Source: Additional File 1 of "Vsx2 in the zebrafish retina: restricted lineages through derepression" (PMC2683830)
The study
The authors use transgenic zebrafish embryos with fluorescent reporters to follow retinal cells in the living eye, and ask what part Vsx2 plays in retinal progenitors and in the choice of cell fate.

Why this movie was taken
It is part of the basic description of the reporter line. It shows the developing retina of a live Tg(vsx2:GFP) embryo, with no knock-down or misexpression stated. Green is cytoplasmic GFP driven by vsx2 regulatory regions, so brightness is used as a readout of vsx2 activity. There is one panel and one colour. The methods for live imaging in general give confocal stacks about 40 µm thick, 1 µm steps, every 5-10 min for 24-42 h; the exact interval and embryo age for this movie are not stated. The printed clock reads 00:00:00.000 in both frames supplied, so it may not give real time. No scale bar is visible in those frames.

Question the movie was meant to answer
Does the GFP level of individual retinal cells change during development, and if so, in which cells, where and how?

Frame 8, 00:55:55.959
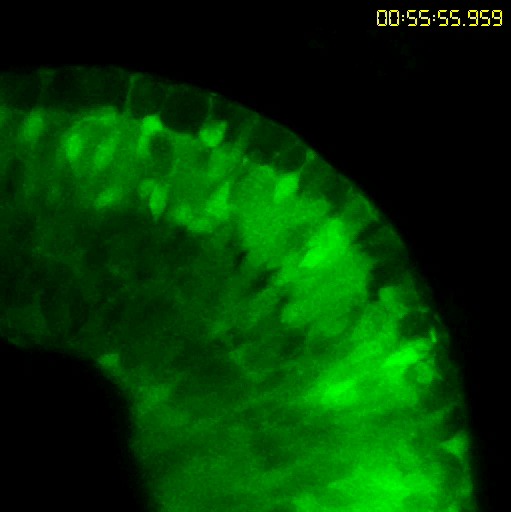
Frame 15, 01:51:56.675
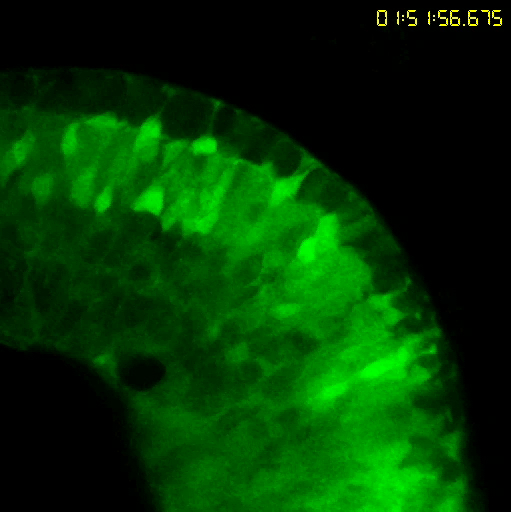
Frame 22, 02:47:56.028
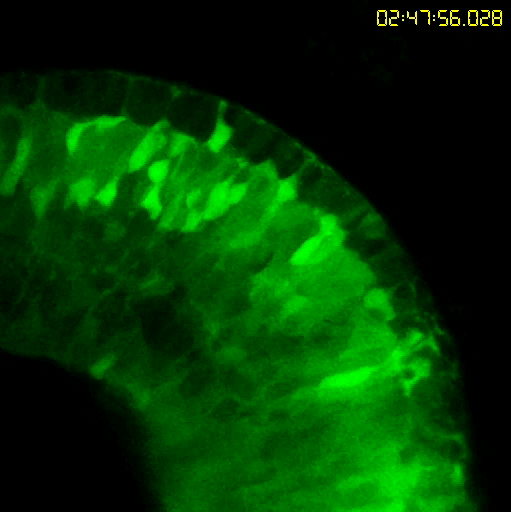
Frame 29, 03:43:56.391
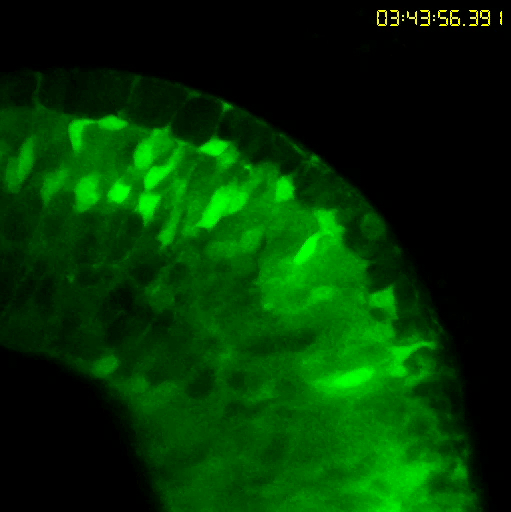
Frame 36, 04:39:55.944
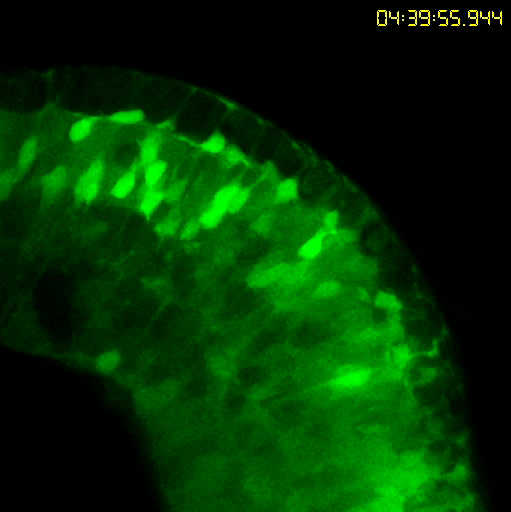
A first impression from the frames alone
Neighbouring cells in one layer diverge: a minority raises vsx2:GFP, then the cells between them dim. Seen: the central band starts as almost uniform moderate GFP. From about frame 8 to 22 scattered cells become very bright while the tissue between holds its level; later the bright cells stay high and that tissue dims (about a quarter in my notes). Uniform bleaching or gain drift cannot give opposite trends, nor the order of brightening first and dimming second. Inference: a subset re-activates vsx2 instead of only retaining progenitor GFP, while neighbours in the same presumptive bipolar zone lose it. The dimming cells need not be non-bipolar. Known: many bipolar cells express vsx1, so the split may lie within the bipolar population or between bipolar cells and Müller glia.

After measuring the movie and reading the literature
Some retinal cells brighten while their neighbours fade
In one living zebrafish eye, a minority of cells in one layer get brighter for a vsx2-driven green reporter and the tissue between them later fades; the 2009 source paper already states and illustrates this, and links the bright cells to one kind of bipolar nerve cell.

What this movie cannot settle comes first: it is one plane and one colour, so 3D tracking, whole-cell GFP totals and cell identity are out of reach.

Early retinal progenitors express vsx2; later the gene stays on in some bipolar neurons and in Mueller glia. The first reader saw a few cells in the central inner nuclear layer become very bright before the tissue between them faded.

The divergence is real at the population level. In a band that follows the retinal edge, the brightest 5% rise from 166 to 242 grey levels, while the lower quartile holds (105 to 115) and then falls to 83. Opposite trends in one band exclude a uniform gain change. Single-cell support is smaller. Of ten peaks at frame 3, six passed a reverse-tracking check by frame 31: four rose, one fell, one was flat. All six bright peaks at frame 31 traced back to dimmer positions, but only two passed that check. In-plane sums rose in two of three cells and fell in the third, so shrinkage is not excluded for every cell.

Brightening leads dimming in four of five sectors. The dimming is not special to this tissue: 22 of 34 dim patches fall and seven rise, and the amacrine layer, photoreceptor layer and peripheral progenitors fall too. Relative to the amacrine layer the loss is 12% by the end, 22% at most. Bleaching, decay or scattered light may explain much of it.

A late bright minority appears in three of four other movies: transplanted clones in S4, vsx2:DsRed cells within the vsx1 layer in S3, and by eye in S2. In S4 the median falls from 83 to 39 while the top 1% dips to about 130 and recovers to 174. S5, about ganglion cell birth, shows none in the frames viewed.

Best explanation: vsx2 bipolar cells raise the reporter as they differentiate, among vsx1 bipolars and Mueller cells. 'Re-activate' overstates it, since no tracked cell began dark. Mechanism and identity are inferred, the latter from the paper's marker figures.

The paper reports this directly. The movie legend says some cells downregulate GFP while a minority upregulate it strongly and begin to differentiate as bipolar cells; Figure 2 marks such cells in this movie; the text covers the vsx1/vsx2 split and Mueller glia. Later work restates the split. Only the time order remains, from one movie, and weakly tied to transcription.

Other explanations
1. Bright cells move into the plane. For: single plane, and only 2 of 6 backward tracks close. Against: 4 of 6 forward-checked peaks rise while in view; clones in S4 do the same. About 10% as the main cause; it adds noise.
2. Gain or laser change. Against: opposite signs in one band. Under 2%.
3. Bleaching, dilution, decay or less scattered light explains much of the dimming. For: amacrine layer, ONL and peripheral zone dim too; relative to the amacrine layer the between-tissue loses 12% by the end, 22% at most. Against: 22 of 34 dim patches fall but 7 rise, which is not uniform; the paper reports sudden holes and loss of vsx2 RNA. About 50%; it leaves the brightening untouched.
4. The same GFP is concentrated by cell shrinkage. For: one of three cells halves in outlined area and its sum falls; another shrinks 415 to 318 px. Against: two of three sums rise 1.8 and 3.5 times. In-plane only. About 15% as the main cause.
5. Dim cells are non-bipolar neurons leaving the layer. Not excluded; less likely given the dense vsx1 layer (S3; Figures 3 and 4). About 15%.

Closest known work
PMC2683830 (source, opened): same movie, same divergence, same vsx1/vsx2 bipolar and Mueller reading. Left over: only the measured time order. PMC10212559 (opened, passages): restates complementary vsx1 and vsx2 bipolar subsets, citing the source; double mutants lose bipolar cells; no such reporter time-lapse in what I read. PMC3205053 (opened, but search words gave no match; abstract): in mouse, a transgene with Vsx2 upstream sequences is on in postmitotic bipolar cells and not in progenitors, compatible with a separate bipolar phase; no live divergence seen in the abstract.

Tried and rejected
Phase-correlation drift correction missed part of the eye's outward shift; a circle fit per frame was used. Nearest-peak linking broke in the crowded layer; template tracking with a reverse check replaced it, and still failed the check for 4 of 10 forward peaks, 4 of 6 backward peaks and 19 of 34 dim patches. Reading the dimming as band-specific was rejected. My earlier statement that bright cells do not shrink was withdrawn after measurement. In S3 the jump between f151 and f166 was not used, since median red nearly doubled (44 to 80); before it, the 99th percentile rose 73 to 153 and the median 35 to 44. In S4 the 99th percentile is not steady: 169 at f204, about 130-136 from f220 to f252, 174 at f260; some frames carry printed marks.

